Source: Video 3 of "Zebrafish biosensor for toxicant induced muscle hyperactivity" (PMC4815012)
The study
The authors made a transgenic zebrafish line carrying GFP under the regulatory elements of the small heat shock protein gene hspb11, and test it as a biosensor for chemicals that affect motor function. They also score the motility of embryos exposed to these chemicals.

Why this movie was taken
It shows the behaviour of a group of whole embryos at 48 hours post-fertilization (hpf), treated from 9 hpf with 3 µM azinphosmethyl, an organophosphate insecticide that inhibits acetylcholinesterase. No touch stimulus is given. A separate movie shows control embryos kept in 0.1% DMSO. The genotype is not stated for this movie. It is a single low-magnification transmitted-light view with no fluorescent reporter; colour in the image does not report any marker. It appears to be filmed from a monitor, with a mouse cursor visible. Scale bar 2 mm. No clock is printed, and the frame interval and duration are not stated.

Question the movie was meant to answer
What is the motility of embryos exposed to azinphosmethyl when they are not touched?

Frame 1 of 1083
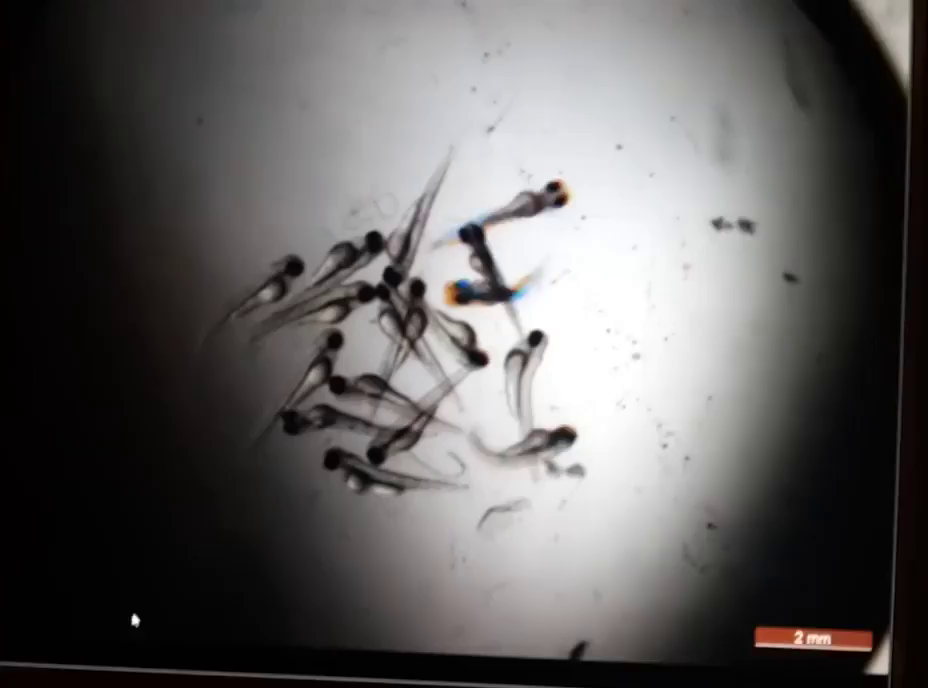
These are about 17 or 18 zebrafish embryos at 48 hpf, free of their chorions, with pigmented eyes, yolk still attached and a long tail of segmented muscle. Movement starts in hindbrain and spinal circuits: motor neurons release acetylcholine at neuromuscular junctions, nicotinic receptors depolarize the muscle, and acetylcholinesterase clears the transmitter so the fibre can relax. At this age, untreated embryos in other work mostly rest, with only occasional unprovoked movements, and swim off when touched. Azinphosmethyl, probably after conversion to its oxon, blocks the enzyme, so acetylcholine should linger and prolong muscle activation. The outcome could be twitching and spasm or, if receptors desensitize or muscle is damaged, weakness and paralysis. Filming without touch asks which activity arises spontaneously.

After about 39 hours of exposure, the embryos have formed recognizable heads, eyes and trunks, so the drug has not stopped gross development. Most lie on their sides in a loose cluster, and a few bodies or tails are bent, which could be contraction or fixed curvature. At least two embryos near the edge of the cluster carry colour fringes, probably because they moved during image capture; their neighbours look sharp. Some muscle therefore seems active already, but one frame cannot give its rate or pattern.

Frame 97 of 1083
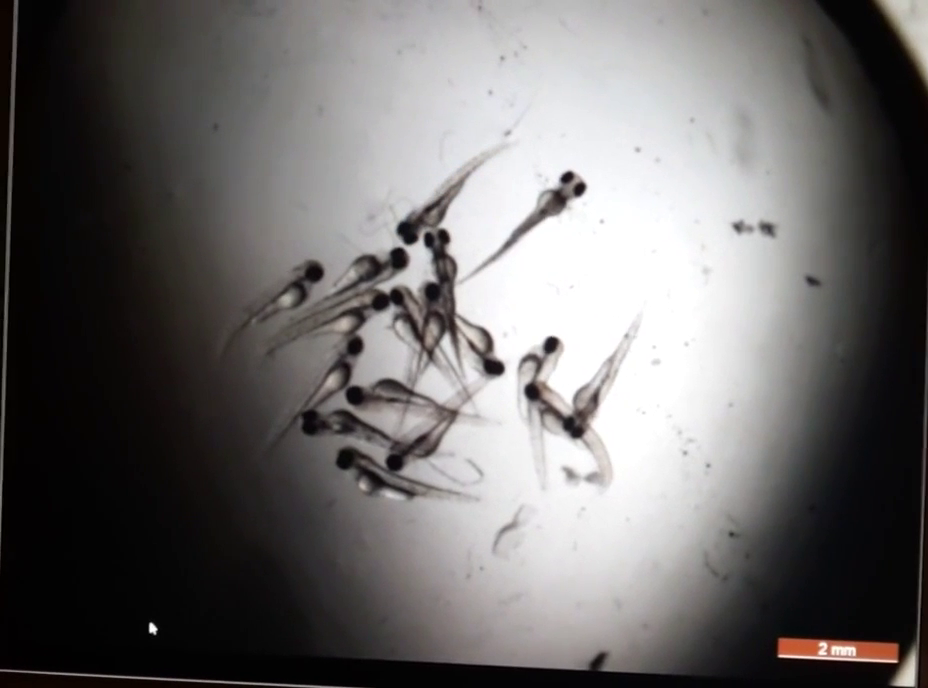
Motor activity is now clear, but uneven: about five embryos produce brief bouts that turn or displace them, while the other dozen or so stay in place. This confirms that the fringed embryos were moving. One early mover turns, then holds its new position with both eyes visible from above. Another reverses its head-to-tail direction and rests with its trunk bent. Later, an embryo leaves the upper cluster, and one appears more than a body length away before settling against a neighbour; identities are uncertain where bodies overlap.

Muscle can therefore still contract strongly and then stop, so these embryos are not paralysed. Lingering acetylcholine probably heightens excitability: in the companion movie, DMSO embryos stay still before any tool enters, so bouts like these are not what untouched siblings of this age do there. Here, however, movers brush neighbours in a tight cluster, so some bouts may be touch responses triggered through sensory neurons. One embryo of the right-hand pair keeps a bent trunk throughout while staying sharp, which fits fixed curvature or sustained contraction better than twitching.

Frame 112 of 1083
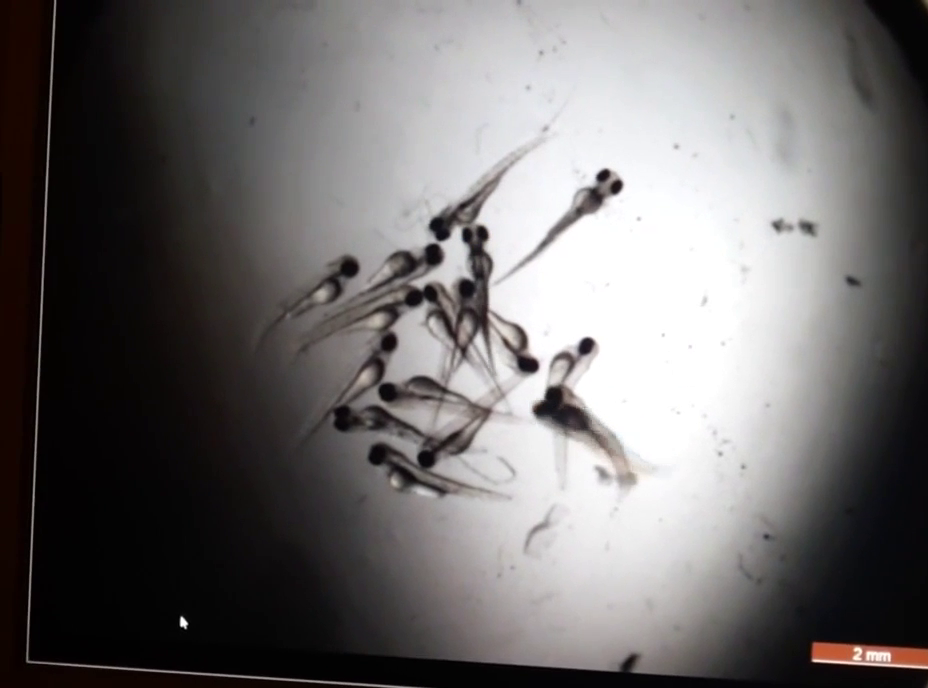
One embryo in the right-hand group starts a new motor bout, probably the one that had just settled there. Its head and tail blur first. Its body then swings through roughly a right angle as its head pushes about a millimetre past its neighbour's head, and it ends lying across that curved embryo, its tail still smeared. To turn like this, spinal circuits must bias motor-neuron drive toward one side, and the persistent tail blur suggests repeated beats rather than one held spasm. Its muscle therefore still relaxes between contractions, which argues against complete depolarizing block in this animal. Slowed acetylcholine clearance could be prolonging the bout, but without a time base or control that is a guess.

The curved neighbours show no clear escape despite contact, perhaps because of weak touch or impaired responses. In the upper cluster, the embryo with both eyes visible briefly jerks its head without travelling, so activity ranges from twitch to turn while most embryos rest.

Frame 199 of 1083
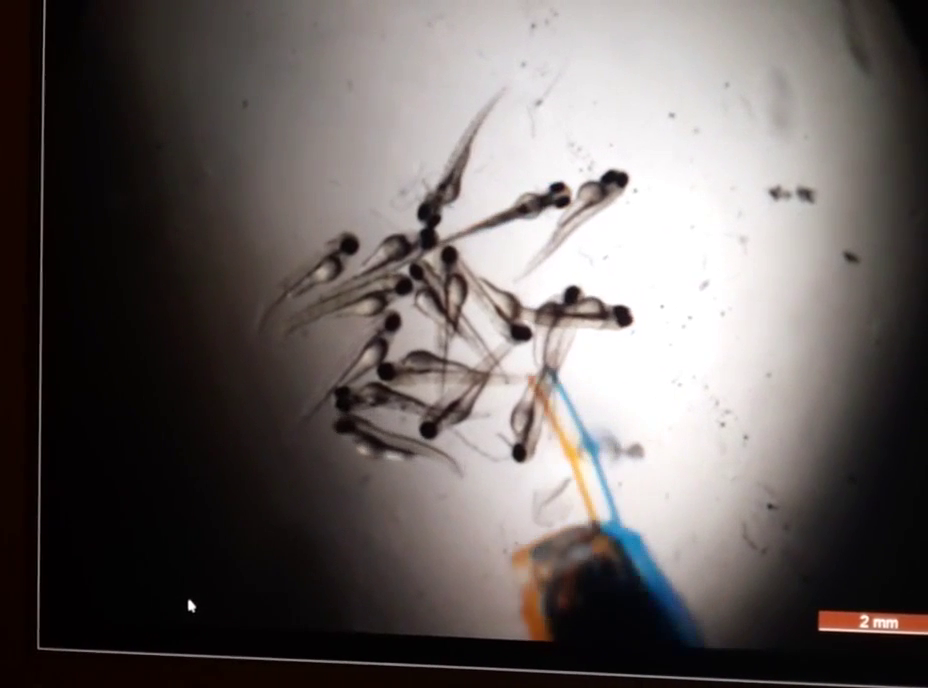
Several embryos make larger swims and turns, but these can no longer all be called spontaneous: a thin probe enters and sweeps into the right-hand group, despite the no-touch description. One bout comes first. The embryo lying across the curved pair darts out between the two groups around frames 121–129, before the probe is visible, so motor drive can still arise without the tool. As the probe approaches, a curved right-hand embryo sweeps its tail round, and the tip then carries it up towards the upper-right embryo. Once the tool has moved away, that animal turns, bends its trunk sharply and swims back across the right-hand group, so the transport was passive but the return was its own. An embryo from the upper cluster also moves off and ends beside the upper-right one.

Where the probe touched skin, Rohon-Beard or trigeminal sensory neurons could have recruited escape circuits. Water displacement or collisions could trigger the more distant mover. These embryos therefore retain strong contraction and relaxation, with no sign of complete neuromuscular block. The head-down embryo near the probe mostly stays put, and most of the left cluster rests.

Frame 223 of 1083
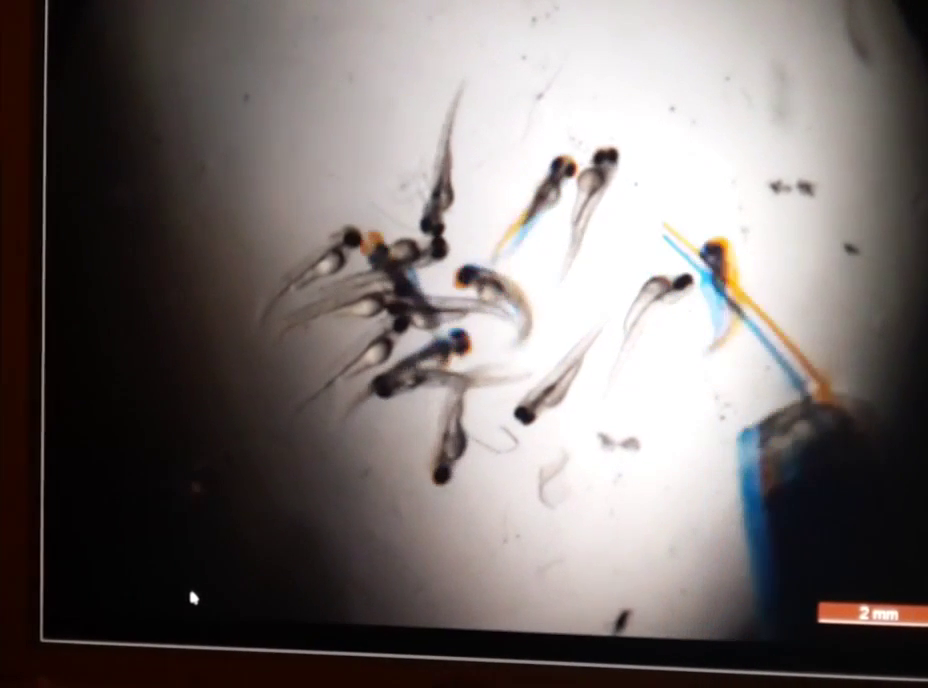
Touch now drives much of the motor activity, as the probe overlaps the head-down embryo and that animal, which had mostly stayed put, turns and shoots past it. The probe is nearly still while the embryo is smeared, so its own muscle is probably propelling it rather than the tool dragging it. Trigeminal or Rohon-Beard neurons have probably recruited hindbrain and spinal escape circuits. An embryo at the cluster's lower edge also leaves, before the broad sweep that follows; water movement or spontaneous drive could explain that.

The sweep then breaks up the right-hand group, and here passive displacement and swimming cannot be separated. Once the tool is to the right, a central embryo still turns and bends its trunk strongly, and an upper embryo shows a smeared tail, so muscle activity continues away from the probe. The leftmost embryos barely move. The touch pathway thus works in at least one treated embryo, but this stretch cannot measure spontaneous motility.

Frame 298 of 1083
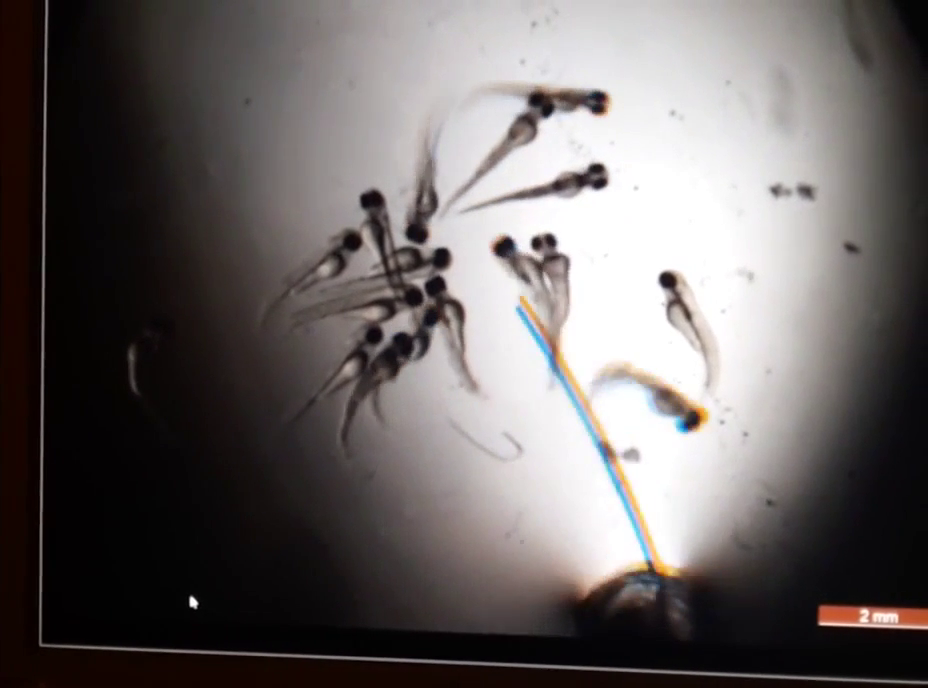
Stirring now recruits swim bouts in several embryos, and those bouts end. The embryo swept out to the right beside the probe tip beats its tail, then settles and holds a gently curved posture through the rest of this stretch, so its response does not become continuous convulsion. A head-down embryo below the cluster curls, swims clear, pauses with both eyes visible, and rolls onto its side. It then turns and swims off with its tail bent, but the probe had just passed close to its tail, so touch could have triggered this second bout.

The sweeping probe scatters the central embryos, and some of that is dragging. Yet three embryos above them are still smeared once the tool is down among the lower cluster, so their own muscle, driven by spinal circuits, is probably moving them. Acetylcholinesterase inhibition has therefore not abolished repeated contraction and relaxation. The movie does not report how fully the enzyme is blocked; elsewhere, azinphosmethyl halved zebrafish acetylcholinesterase activity at 0.15 µM and almost abolished it at 6 µM (PMC3242778), so strong inhibition is likely here. Several leftmost embryos stay put; a high response threshold or partial weakness could explain that, as could ordinary rest.

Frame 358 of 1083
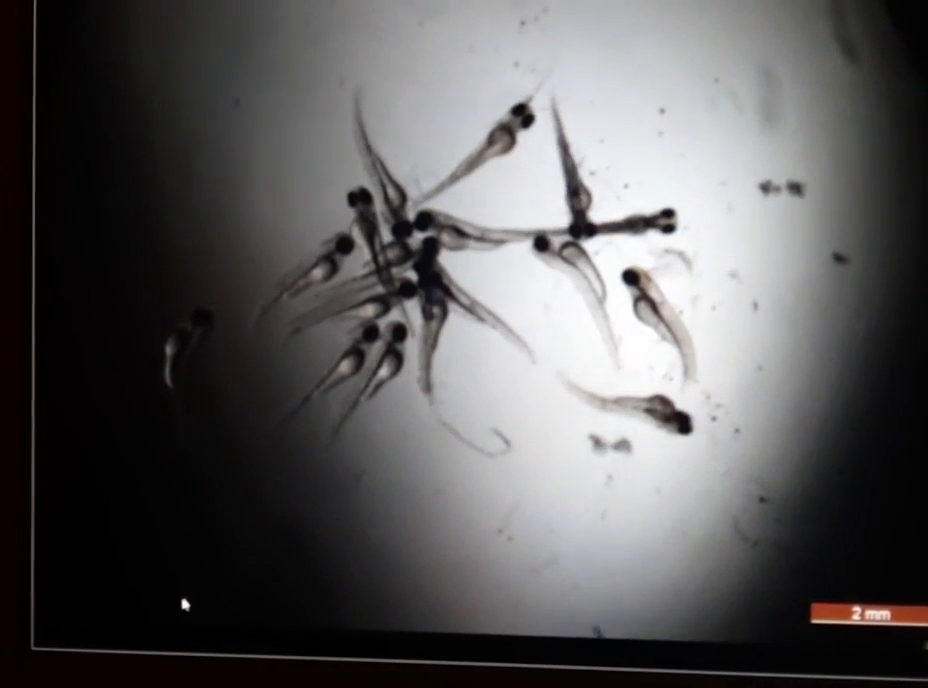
Motor activity falls off as stirring ends, and once the probe has gone the embryos are nearly all sharp and still; the last clear smears are small jerks in the crosswise upper-right pair near frame 351. The embryo that swam off low on the right beats on, stops upright with a straight trunk, then rolls onto its side as the tool withdraws nearby. The roll could be a weak bout or water displacement, perhaps with poor balance.

Upper right, one embryo swims across and comes to rest touching another. Its head then jerks, and the neighbour soon swings its trunk to a new angle while the probe is distant, so contact or spontaneous drive could be responsible. In contrast, a lower-cluster embryo stays put although the probe overlaps its tail; reduced response is possible, but actual touch is uncertain. The isolated far-left embryo drifts slowly inward without clear beating, probably carried by water.

These muscles still relax after activity, arguing against sustained convulsion.

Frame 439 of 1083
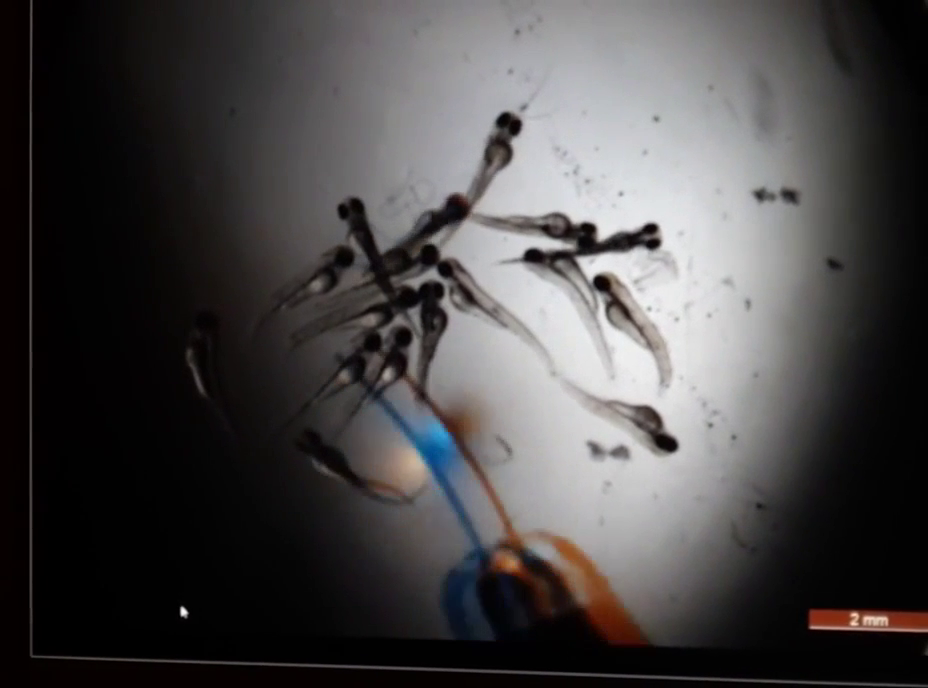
Motor drive continues without the tool, in the clearest unprovoked stretch since stirring began. With no probe in view, the crosswise upper-right embryo flicks its tail without travelling. The embryo whose tail tip lies against that animal's head then whips round through the central cluster, swims past its lower edge, and stops head-down with a straight trunk. Spinal circuits probably generated both bouts, although the flick may have touched the second animal and recruited its sensory neurons. The swimmer's quick return to rest shows its muscle relaxing, so acetylcholine is not holding it in contraction.

The upper-right embryo later swings its trunk through about a right angle while the returning probe is millimetres away, making direct touch unlikely. As the tool nears, the resting swimmer turns with its tail strongly bent, while an upper-cluster embryo far from the tip reverses direction. Two lower-cluster embryos remain in place although the probe overlaps their tails; contact is unproven, but impaired sensation or weakness is possible.

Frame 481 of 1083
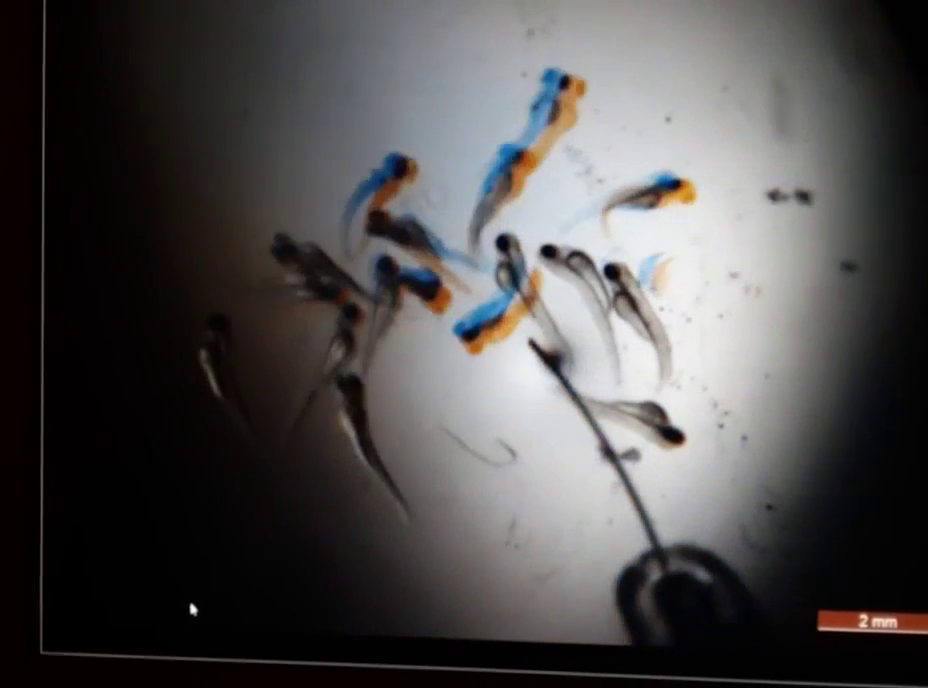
Motor bouts now run at two distances from the tool. Beside it, the central cluster breaks apart as the tip sweeps through, and one embryo at the tip bends sharply; pushing and active C-bending cannot be separated there. Farther away, the crosswise upper-right embryo and its neighbour both start moving while the two curved embryos just below stay sharp, so water flow alone is unlikely. The neighbour swings upright, swims about a millimetre, reverses direction, and rests straight near the uppermost embryo. The crosswise animal keeps changing angle and is still smeared at the end: closely spaced bouts, or prolonged drive from slowed acetylcholine clearance, though this is a guess without control timing.

The strongly bent embryo below the cluster straightens early, so its muscle relaxed. By the end several upper embryos smear while the probe is still, but loose debris moves too, so currents may carry some. The lower-right head-down embryo stays put even with the probe over its tail.

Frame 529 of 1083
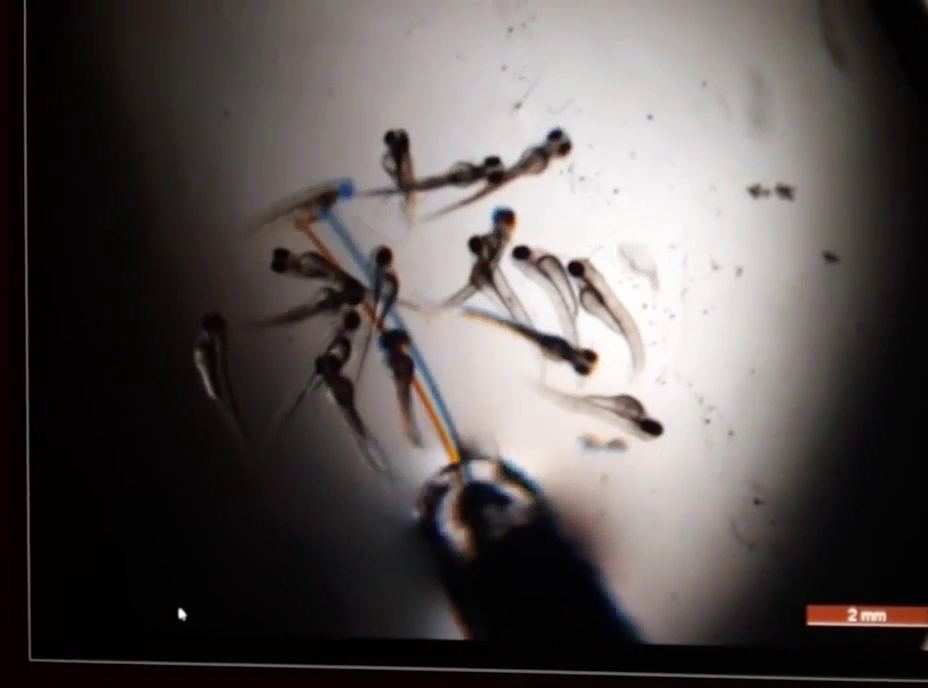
One treated embryo keeps beating after the tool leaves it, so the drive in its spinal circuits outlasts any contact. The embryo at the tip straightens, and its tail is still smeared once the probe has withdrawn. It then swings head-down among the right-hand tails and stops. Its muscle therefore contracts, relaxes and rests.

A central embryo coils into a tight C with the probe one to two millimetres off, then opens as its tail sweeps out. That argues against pushing. The bend lasts longer than the neighbours' jerks, so lingering acetylcholine could be prolonging it, but repeated bouts would also fit without control timing. An upper-left embryo also turns while the tool is at the far right, so touch is unlikely.

The crosswise embryo sharpens early, so its earlier smear did not become continuous convulsion. Later the probe sweeps across this animal, and its disappearance from the upper right may be dragging. The curved right-hand pair, the lower-right embryo and the far-left embryo barely move: weakness, high threshold or rest.

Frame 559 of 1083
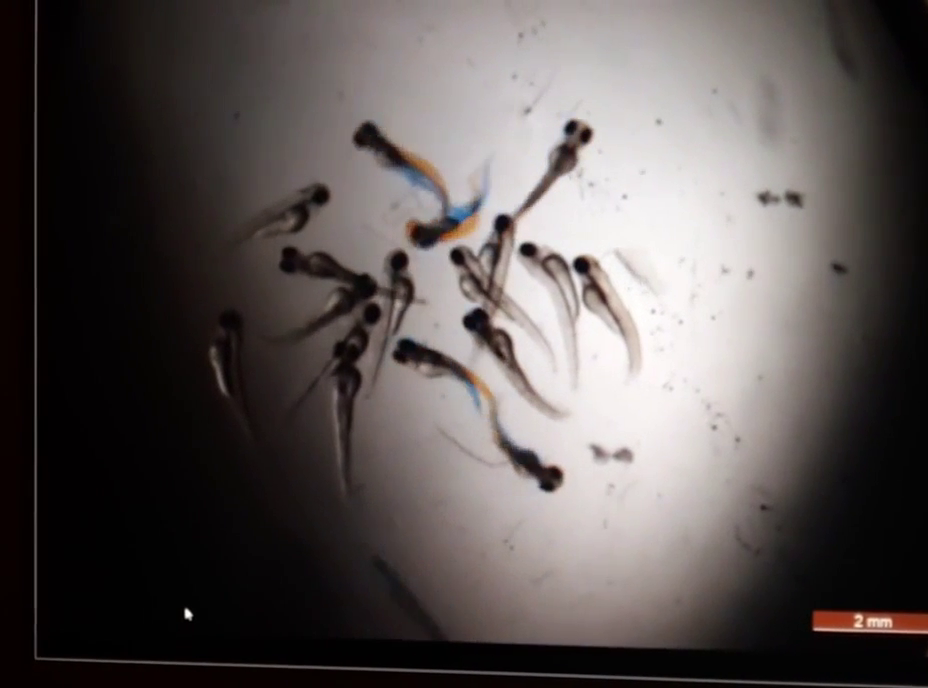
A burst of motor activity spreads through animals the probe tip is not touching, and it includes the lower-right embryo that had long seemed unresponsive. With the tip still over the left cluster, the whole dish appears to jolt. The lower-right embryo and the straight one above it swing round almost together, and the former ends head-down with an S-shaped trunk. This weakens my suggestion that it was too weak to move; rest or a high threshold fits better. Skin deflection by moving water probably recruited touch neurons, because sound-evoked startle usually matures later, although spontaneous drive remains possible.

As the tool withdraws, the upper crosswise embryo turns and bends tightly, then the uppermost embryo bends beside it, perhaps after contact. The central embryo that the probe had overlapped also turns and is still beating once the tool has left. Alternating trunk bends mean muscle on each side still relaxes, so inhibited acetylcholinesterase has not locked these animals into contraction. Most left-cluster embryos and the curved right-hand pair remain quiet, so recruitment is uneven.

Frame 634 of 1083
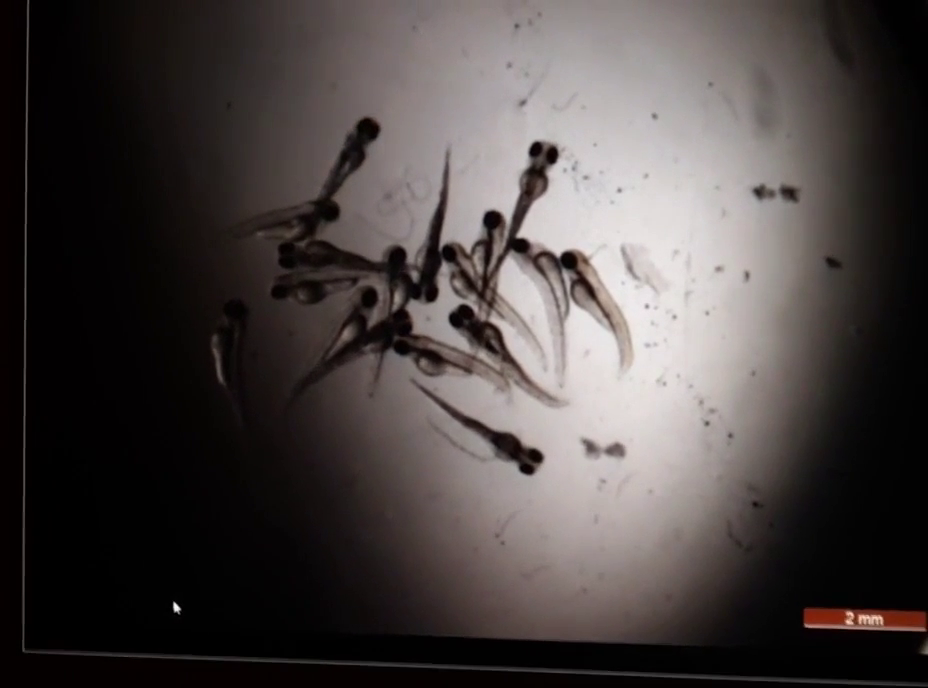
Motor bouts keep arising with no probe in view, now one animal after another rather than in a dish-wide burst, so some drive is internal or passed on by contact between neighbours. First, bouts left over from the stirring end: the lower-right embryo's S-bend straightens, and the tightly bent upper embryo beats head-down, then stops with a straight trunk. A left-cluster embryo reverses direction and rests. The uppermost embryo pauses beside a neighbour, bends into a smeared C, then turns stepwise until its head points the opposite way.

Later the central embryo curls its tail and straightens it, and a lower-left embryo swings round until its head meets it; touch may link these two. Left-cluster animals that had stayed quiet can therefore contract, which weakens weakness as an explanation for their stillness. The curved right-hand pair still rests. Repeated turns in one animal could reflect heightened excitability from slowed acetylcholine clearance, but without control timing that is a guess. The muscle still relaxes between bouts.

